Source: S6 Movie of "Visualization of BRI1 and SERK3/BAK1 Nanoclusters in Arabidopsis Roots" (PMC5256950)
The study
The authors image the brassinosteroid receptor BRI1 and its co-receptor SERK3/BAK1 at the plasma membrane of epidermal cells in living Arabidopsis thaliana roots, and ask how the receptors are arranged and whether hormone signalling affects this.

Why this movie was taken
It is one of two movies captioned SERK3-GFP, alongside movies of BRI1-GFP and an ER marker. The seedling root expresses SERK3/BAK1 fused to GFP under its native promoter (Col-0 background); grey level is the fluorescence of the tagged co-receptor. Single panel, single channel. The method is variable-angle epifluorescence microscopy, in which an inclined laser beam lights only a thin layer at or near the cell surface; because the root is curved, only a narrow region near the coverslip is visualized. According to the methods, cells are in the elongation zone, GFP is excited at 473 nm, and frames are 100 ms apart with 100 ms exposure (500 frames, about 50 s); camera pixels are 130 nm. No clock or scale bar is printed. Hormone or inhibitor treatment is not stated for this movie.

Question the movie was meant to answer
How is SERK3-GFP distributed at and near the cell surface, and does its signal move or change over time?

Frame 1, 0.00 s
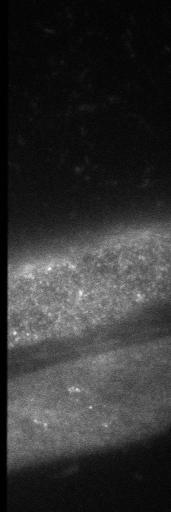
Two neighbouring epidermal cells of the root elongation zone present their outer faces here, each carrying SERK3/BAK1, a single-pass receptor kinase with a short leucine-rich-repeat ectodomain. From other work, brassinosteroid bound to BRI1 creates a docking surface for SERK3, and the two kinases then transphosphorylate to start signalling that promotes cell elongation. SERK3 also partners immune receptors such as FLS2, so its signal need not mark brassinosteroid complexes. Newly made protein reaches the membrane by secretion, and endocytosis returns some to endosomes, so a thin optical layer can contain both membrane and cortical vesicle pools.

At the start, one cell shows SERK3-GFP as a dense, uneven mosaic of fine, closely packed spots over a continuous background, which suggests the co-receptor is spread across the membrane but locally concentrated. A few brighter, larger bodies stand out and are probably endosomes or Golgi/TGN-derived compartments just beneath it. The adjacent cell has a smoother haze with only a few bright puncta, perhaps because its membrane lies outside the sharpest illuminated layer; the dark strip between them is where their surfaces curve away toward the shared wall. A single frame cannot separate membrane clusters from vesicles; persistence versus rapid travel over the coming seconds should.

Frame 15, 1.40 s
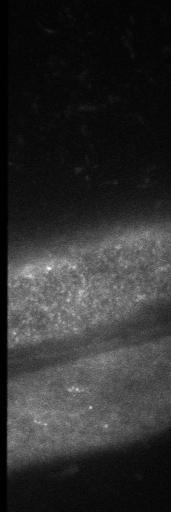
Over these 1.4 s, SERK3-GFP keeps its overall distribution in both cells. The spotted cell already dims by about 8% and its neighbour by about 5%; a loss this fast and smooth, with no pattern change, is probably bleaching. Several bright bodies hold their positions: one near the far edge of the densely spotted cell, and the small cluster and isolated puncta in its neighbour. Golgi bodies in plant cells can move at just under a micrometre per second on average, and some myosin-driven puncta at several (PMC8514473), so these bodies are not riding such traffic now. They could be paused or tethered compartments, or SERK3 concentrated in the membrane itself, which makes my earlier endosome/Golgi reading less secure.

The bright body in the middle of the spotted cell dims a little but stays as a short, elongated concentration, so internalization is not shown. The mosaic is real structure rather than camera noise: roughly 60% of its resolvable spots are found again within about 0.2 µm after a second, far more than chance. SERK3 clusters therefore persist at least this long, although the crowding hides the paths of those that are lost.

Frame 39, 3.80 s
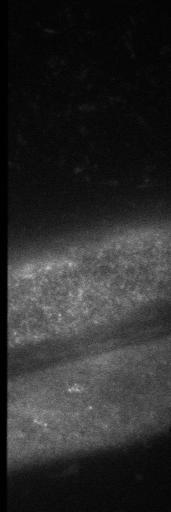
SERK3-GFP stays spread across both cell surfaces, while the bright bodies along the far edge of the densely spotted cell prove restless. The persistent one changes strength and is clearly weaker by 3.8 s. A second spot beside it flares at about 2.6-3.1 s, then sinks back into the local patch. A third shifts its peak by roughly half a micrometre between 3.1 and 3.5 s, either by hopping or because one of two close bodies fades as the other brightens. Flares of half a second and short shifts fit compartments jostling and bobbing through the thin illuminated layer; SERK3 briefly concentrating in the membrane is less likely but possible. Neither delivery by exocytosis nor endocytic uptake is shown, since no spot visibly spreads or departs.

The neighbour behaves differently. Its small cluster flickers from frame to frame but keeps the same few members in the same arrangement, and its isolated puncta stay exactly in place while dimming. Because both cells also dim overall, bleaching probably contributes, so this is not evidence that SERK3 is leaving the membrane.

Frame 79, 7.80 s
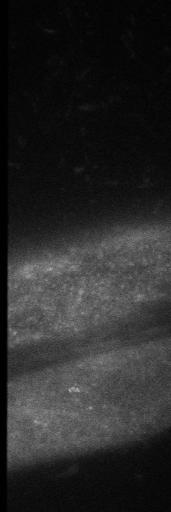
SERK3 stays concentrated at the same few sites rather than being carried across the cell. Along the far edge of the spotted cell, the persistent body strengthens around 4.5 s, softens, and is clear again at 6.5-7.1 s, so the weakening I noted at 3.8 s was reversible and not loss of the co-receptor. The spot beside it flares again at 3.9-4.5 s and at 5.6-5.9 s. These flares follow their own timing at each body, as independently jostling compartments would, rather than the shared timing expected of a focus change.

In the neighbour, the isolated punctum and small cluster remain anchored, and the cluster keeps its shape apart from frame-to-frame flicker. The punctum nearer the cell's outer edge drops to about half its early strength by 5 s without moving.

The spotted cell has lost about a quarter of its signal by 7.8 s, its neighbour about 15%. Part of the mosaic's fading is turnover: only about a third of its starting spots are still found in place, while many spots remain visible. Bleaching explains the overall loss, and either movement or exchange of SERK3 clusters could explain the changed pattern.

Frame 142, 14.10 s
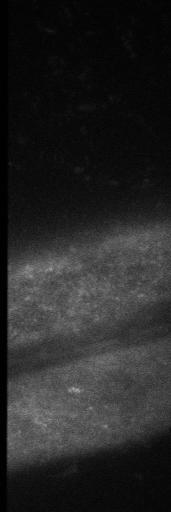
SERK3 stays anchored at the neighbour's sites, while the far-edge bodies of the spotted cell wander within small domains. The neighbour's two isolated puncta, both present since the first second, keep their positions to within a few hundredths of a micrometre. The inner one fades gradually, and the one nearer the outer edge recovers slightly at 10-12 s, then holds. No new compartment arrives, so there is no turnover of sites to explain, and bleaching of immobile SERK3 is the simplest reading. The larger cluster holds its place and shape.

In the spotted cell, the persistent far-edge body drifts roughly 0.3 µm along the edge by 9-11 s, returns by about 12 s, and loses nearly half its strength. Its companion flares at 9.0-9.5 s and again at about 12-14 s, shifting by a few tenths of a micrometre. Immobile puncta in one cell and confined wandering in the other suggest two kinds of site: probably SERK3 held at the membrane or in firmly tethered bodies, and loosely held compartments beneath it. The mid-cell concentration persists throughout.

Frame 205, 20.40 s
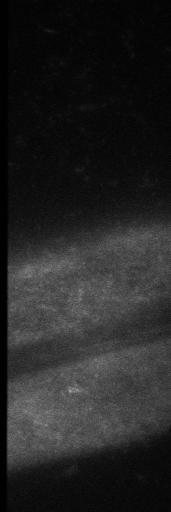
SERK3 remains spread over both surfaces, and the spotted cell's long-lived mid-cell concentration now stands out as a short streak running across the cell. It occupies the site of the bright body seen from the start, is about 1.7 µm long, and regains about a quarter of its contrast by 18-19 s after a low at 14-15 s. A second, similar streak between it and the cell's near end is clear as well. These sites become conspicuous mainly because the surrounding mosaic fades faster than they do, so they need not be newly assembled. Each could be a row of tethered vesicles, an elongated compartment just under the membrane, a membrane fold or a linear SERK3 assembly.

In the neighbour, the larger cluster keeps its place, width and excess brightness, and both isolated puncta remain until 19 s, when the inner one begins a further decline.

The spotted cell keeps dimming faster than its neighbour and falls below it in brightness at about 19 s. Bleaching concentrated in the illuminated membrane layer would do this; no SERK3 uptake is visible.

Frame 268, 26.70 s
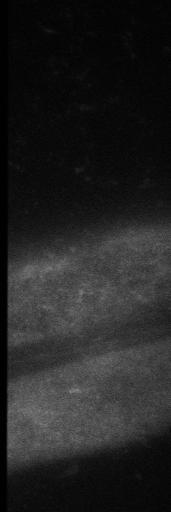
Two classes of SERK3 site now separate by how long they last. In the neighbour, the two isolated puncta that had stayed in place since the start fade into the haze by about 24-25 s without moving, whereas the cluster beside them keeps its position, width and most of its brightness. In the spotted cell, the mid-cell streak and the second streak nearer the cell's near end also hold steady contrast; the first often looks like two linked spots, strongest at the end nearer the cell's outer edge.

Fading in place, with no departure or spreading, fits bleaching of small, poorly replenished SERK3 pools, although loss into the cell straight down from the surface would look the same. The durable sites may lie deeper, where excitation is weaker, or may exchange SERK3 with their surroundings. Uneven but stable lines fit a few tethered vesicles or a tubular compartment better than a uniform membrane fold, though a membrane assembly is still possible. Both surfaces keep dimming gradually, and no SERK3-bearing body is seen crossing the cell.

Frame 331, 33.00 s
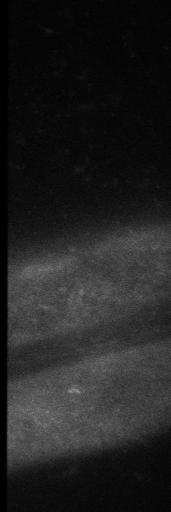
SERK3 is still held at the same sites, and the neighbour's anchored cluster has now lasted the whole 33 s. It remains the same group of three or four closely packed spots, within about 2 µm; single-frame changes in its outline do not last. Endocytic coat proteins in Arabidopsis roots stay at the surface for about 13 s (AP2, PMC5401915) to about 45 s per event (PMC8691179), so a group this stable is unlikely to be one clathrin-coated pit, although a longer-lived clathrin patch cannot be excluded. It is more probably a few vesicles or a small tubular compartment tethered in the cell cortex, perhaps by cytoskeleton, or a stable membrane assembly; its lack of wandering favours something firmly fixed.

In the spotted cell, the mid-cell structure persists, mostly as a spot with a faint tail, and the second streak stays in place with steady contrast. The far-edge concentration has softened into a diffuse band and the mosaic continues to flatten, fitting bleaching or slight defocus rather than uptake of SERK3.

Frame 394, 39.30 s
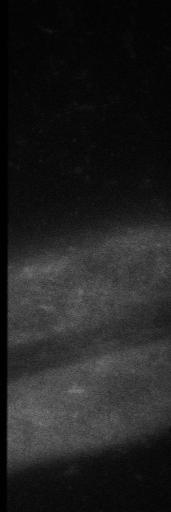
SERK3 stays in place on both cell surfaces, and the neighbour's anchored cluster keeps its size and brightness. Its outline flickers between frames, but averaged over a second the same few spots remain, only slightly more compact than before. Sub-second flicker on a stable plan could come from small movements in depth or from SERK3 exchanging within the site, with camera noise adding to it; it is not assembly or dispersal.

In the spotted cell, the mid-cell spot persists, and the streak between it and the cell's near end holds its position and orientation and strengthens slightly against its dimming surroundings. A site that brightens relative to its background while that background bleaches is either supplied with fresh SERK3 or lies where less light reaches it. The far-edge concentration also remains as a soft band. Overall signal falls by only 2-4%, so neither net SERK3 uptake nor delivery is detectable, although balanced exchange would be invisible.

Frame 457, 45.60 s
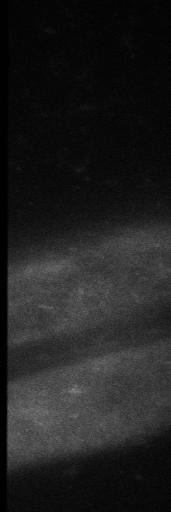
SERK3 remains in its long-lived sites with no lasting rearrangement. The second streak in the spotted cell, about 1.6 µm long and oblique to the cell's axis, keeps its position, orientation and contrast throughout, so its clear appearance at 45.6 s is one view of a stable structure. A line this stable could be a tubular compartment or a few vesicles held along a cortical filament, but a membrane fold or linear SERK3 assembly would also fit; no cytoskeletal marker is present to decide.

The mid-cell streak loses contrast slowly while its brightest end remains as a spot. The neighbour's cluster stays put and dims slightly, and a fainter body beside it is also still there, unlike the isolated puncta that faded earlier. The broad membrane signal falls by only a few percent, so no net SERK3 uptake or delivery is detectable.

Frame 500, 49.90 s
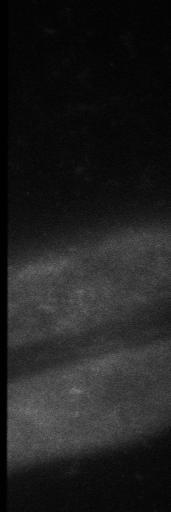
SERK3 ends the recording spread across both cell surfaces with a few concentrations still in place. The neighbour's anchored cluster holds an even strength over these last seconds and has lasted the full 50 s, keeping about three quarters of its initial excess over the haze. The fainter body beside it is equally steady. In the spotted cell, the second streak remains a distinct line to the end and the mid-cell spot persists more faintly.

These durable sites contrast with the isolated puncta, which faded out halfway through, and with the far-edge bodies, which wandered and flared early on. Firmly tethered compartments, perhaps a little below the brightest layer, would behave this way, and so would stable SERK3 assemblies in the membrane. The fine mosaic is now much flatter than at the start, probably because its clusters bleached faster than the diffuse signal, with slight defocus possible. Its spots could be followed only in the early seconds, when they persisted for seconds while the pattern slowly changed. There is no large-scale redistribution of SERK3, and without BRI1 or a hormone comparison the movie cannot tell whether any site is signalling.

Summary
SERK3/BAK1 is a co-receptor kinase that, from other work, joins hormone-bound BRI1 or immune receptors at the plasma membrane, while secretion and endocytosis maintain its surface pool. In these two elongation-zone epidermal cells, SERK3-GFP stays spread over both surfaces for the whole 50 s. At 0 s one cell carries a dense, fine mosaic, and its neighbour a smoother haze with a few bright puncta. Mosaic spots persist for seconds: about 60% are found in place after 1 s and a third after 8 s. The spotted cell loses 47% of its signal by 49.9 s and its mosaic flattens; the neighbour loses 29%.

Brighter sites fall into three groups. Along the spotted cell's far edge, bodies flare for about half a second and wander within roughly 0.5 µm, mainly in the first 15 s. In the neighbour, two isolated puncta stay fixed from 0 s and fade in place by about 24-25 s. The neighbour's cluster and two short streaks in the spotted cell last to 49.9 s: the mid-cell streak sits where a bright body was from the start, and the second is distinct from about 10 s. No SERK3-bearing body is seen crossing a cell, fusing or being internalized.

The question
The movie answers this partly. For distribution, SERK3-GFP is uneven at and near the surface, with fine, closely packed spots over a continuous background (0 s) and a few brighter bodies in or just beneath the membrane. For movement, the broad pattern and durable sites stay in place (0, 20.4, 39.3 and 49.9 s). Motion is local: confined wandering of the far-edge bodies, and gradual change of the mosaic over several seconds. For change over time, signal falls and the mosaic flattens, probably because its clusters bleach faster than the diffuse signal. The movie cannot show whether the mosaic changes by diffusion, exchange or turnover of clusters, or whether any site is signalling.

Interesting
1. Sites differ in mobility and lifetime. Isolated puncta are immobile to a few hundredths of a micrometre yet fade by 25 s, far-edge bodies wander, and the cluster keeps its arrangement and about three quarters of its excess brightness for 50 s. They could be membrane clusters, loosely held vesicles and firmly tethered compartments respectively. I am confident of the difference and not of the identities. The sites shift slightly with the root while specks outside it do not, so they probably belong to the cells, but autofluorescence needs an untransformed control. Endosome, TGN and plasma-membrane markers, then actin or microtubule disruption, would test the rest.

2. The spotted cell dims faster than its neighbour, starting brighter and falling below it after about 19 s, and its mosaic loses about a third of its relative contrast by 30 s. The other SERK3-GFP movie of the study dims by a similar amount but keeps most of its relative contrast, so uniform bleaching is not the whole explanation. Poorly replenished clusters may bleach over a deeper, lasting haze, or the root may shift slightly out of the layer; specks outside the root stay equally sharp, which argues against a general focus loss. Confidence is low. FRAP, lower laser power and focus control would separate these.

3. Two SERK3 streaks, each about 1.6-1.7 µm long, keep fixed positions and different orientations. The second strengthens slightly against its surroundings as they dim. They could be tubular compartments, vesicles along cortical filaments, membrane folds or linear assemblies. Confidence is high that they are real and low on cause. Two-colour imaging with microtubule, actin or ER markers and a membrane dye would help.

